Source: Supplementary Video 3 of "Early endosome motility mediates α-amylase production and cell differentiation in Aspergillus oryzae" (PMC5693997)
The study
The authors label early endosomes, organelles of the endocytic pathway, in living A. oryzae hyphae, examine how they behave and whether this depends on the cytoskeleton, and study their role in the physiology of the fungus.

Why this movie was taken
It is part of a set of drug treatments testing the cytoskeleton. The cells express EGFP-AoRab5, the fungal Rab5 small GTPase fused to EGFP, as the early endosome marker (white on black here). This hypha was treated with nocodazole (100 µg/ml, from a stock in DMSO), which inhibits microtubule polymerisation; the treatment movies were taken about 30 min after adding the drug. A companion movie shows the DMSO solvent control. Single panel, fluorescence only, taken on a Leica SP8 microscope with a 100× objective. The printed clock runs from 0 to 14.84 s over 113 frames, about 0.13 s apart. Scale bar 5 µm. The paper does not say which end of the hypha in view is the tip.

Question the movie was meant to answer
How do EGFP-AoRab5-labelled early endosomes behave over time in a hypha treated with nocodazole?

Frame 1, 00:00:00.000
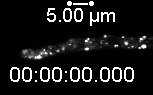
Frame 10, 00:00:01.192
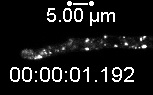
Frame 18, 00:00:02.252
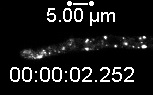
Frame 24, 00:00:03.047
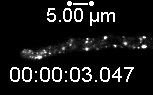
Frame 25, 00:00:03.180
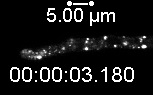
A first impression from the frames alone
Residual motor-like runs of small endosomes all go away from the rounded end. Seen (notes from the full frame series; the contact sheets sample it too sparsely to retrace every run): about six short runs of 1-3 µm at roughly 1-4 µm/s, all away from the rounded end and hugging the cell edges. The companion DMSO hypha, per the notes, shows traffic in both directions. Established: in other filamentous fungi, kinesin-3 and dynein move early endosomes in opposite directions, with plus ends facing the tip near the apex. Inference: nocodazole may leave a few stable microtubules on which minus-end runs persist while plus-end runs fail, for example because the dynamic plus-end segments are lost first. Then the drug would bias transport rather than only reduce it. Six runs could share a direction by chance, some may use the same track, and which end is the tip is not stated.

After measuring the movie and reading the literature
Few endosomes still run, away from the tip
In the one drug-treated fungal filament filmed, six small endosomes still made clear fast runs, all six away from the tip, although the paper says that movement was abolished; six runs on about three stretches of one filament cannot show that the drug favours a direction.

The claim that the drug biases direction cannot be tested here: there is one nocodazole hypha, no tubulin label and no motor mutant under drug. What can be checked is whether the runs exist and which way they go.

Early endosomes normally shuttle both ways along microtubules, and the paper says nocodazole abolished this. Yet the treated hypha still shows fast runs. Kymographs show thin slanted lines between parked endosomes, and five runs can be followed in the frames. Six clear runs, at 1.1 to 3.6 µm/s, go away from the rounded end; two fainter candidates do too.

A detector that treats both directions alike found six long runs away and none toward at three thresholds. At looser settings it also found lines toward the tip: 6 to 3 for long lines, 12 to 7 for shorter ones, and with no length limit 26 to 18. Many of those are jitter of parked endosomes, but the three long ones were not checked by eye. Planted runs were recovered about equally both ways, though dim ones in the crowded end were mostly missed. Correlating successive frames, without following any spot, gave one lobe in the treated shank and two in DMSO. The effect sits mostly on the lower edge; the end zone has none, and some edge-quarters lean tipward.

Fig. 1E marks the tip at right. Its slanted nocodazole streaks match runs A, B and D of this movie mirrored (by eye). So the rounded end is the tip, and the paper prints about three of these runs without comment. In this hypha 'abolished' should read 'reduced to roughly a tenth' of the one DMSO hypha.

The best explanation is that a few microtubules survived; this is inferred. If plus ends face the tip, dynein would be the motor, also inferred. The shared direction is weak evidence: six runs on about three stretches, which agree by chance one time in four if each is one-way, and 4 of 12 overlapping DMSO windows were at least five-fold one-sided over 10 s. In Ascomycetes, kinesin-3 is reported to favour less dynamic microtubules, which does not suit selective loss of tipward runs. Actin-driven drift in U. maydis goes tipward and is far slower. The ΔAohok1 hypha, also nearly immobile, shows one run each way.

My searches found no report of one-way endosome traffic under partial microtubule loss in fungi, but cover only open papers by title and abstract. The six runs stand; the drug-caused bias is untested.

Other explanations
1. Drug stops tipward (kinesin-3) runs and spares dynein runs: 15%. For: 6 of 6 clear runs away, with similar detector sensitivity both ways. Against: one hypha, about three stretches, weak tipward lines at loose settings, one-way windows in DMSO. Reported preference of Ascomycete kinesin-3 for less dynamic microtubules would, if those survive the drug, favour tipward runs.
2. Mixed-polarity microtubule pieces with kinesin-driven runs: about 10%. Not tested.
3. Actin/myosin-V: <5%. U. maydis drift without microtubules is tipward and ~0.0004 µm/s, for peroxisomes. Myosin-5 itself moves at ~1.3 µm/s there, so speed alone does not exclude it.
4. Bulk flow or drift: <3%. Neighbouring large puncta stay put; A and B differ in speed in the same stretch.
5. Noise or linked blinking: <3% for A, B, D, F, G; about 10% for C; about 30% for E and H.
6. Tipward runs missed: possible for dim spots, mainly in the crowded end.

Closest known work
Nearest, opened: PMC5693997 (source). Same movie; Fig. 1E already plots about three of the runs; text says abolished. Left as new: the count and the shared direction (6 of 6) in this one hypha.
PMC4148197 (opened at passages): tipward by kinesin-3, retrograde by dynein; Ascomycete kinesin-3 uses less dynamic microtubules. No one-way runs under partial drug loss in the passages read.
PMC3282709 (opened at passages): UncA prefers a modified microtubule subset; concerns track choice, not drug bias.
PMC4895713 (opened at passages): U. maydis with benomyl; slow tipward peroxisome drift by myosin-5; opposite direction, different cargo.
PMC3237463 (opened at passages): A. nidulans benomyl and myosin-V growth; no endosome runs in the passages read.
PMC9802684, PMC9882315: search results only, not opened.

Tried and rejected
First detector counted peaks, not runs (15/0 at threshold 2.2 but 19/9 at 1.9, 37/32 at 1.6, 82/100 at 1.3): not independent events. Detector without a length limit gives both directions. A check failed and was replaced by; a check returned nothing and was rerun as a check. Drift, repeated frames, flow and unequal detector sensitivity were considered and rejected. Mild dimming (29.4 to 25.1, overlay included) and saturated large puncta do not create direction. No direction bias in the end zone.

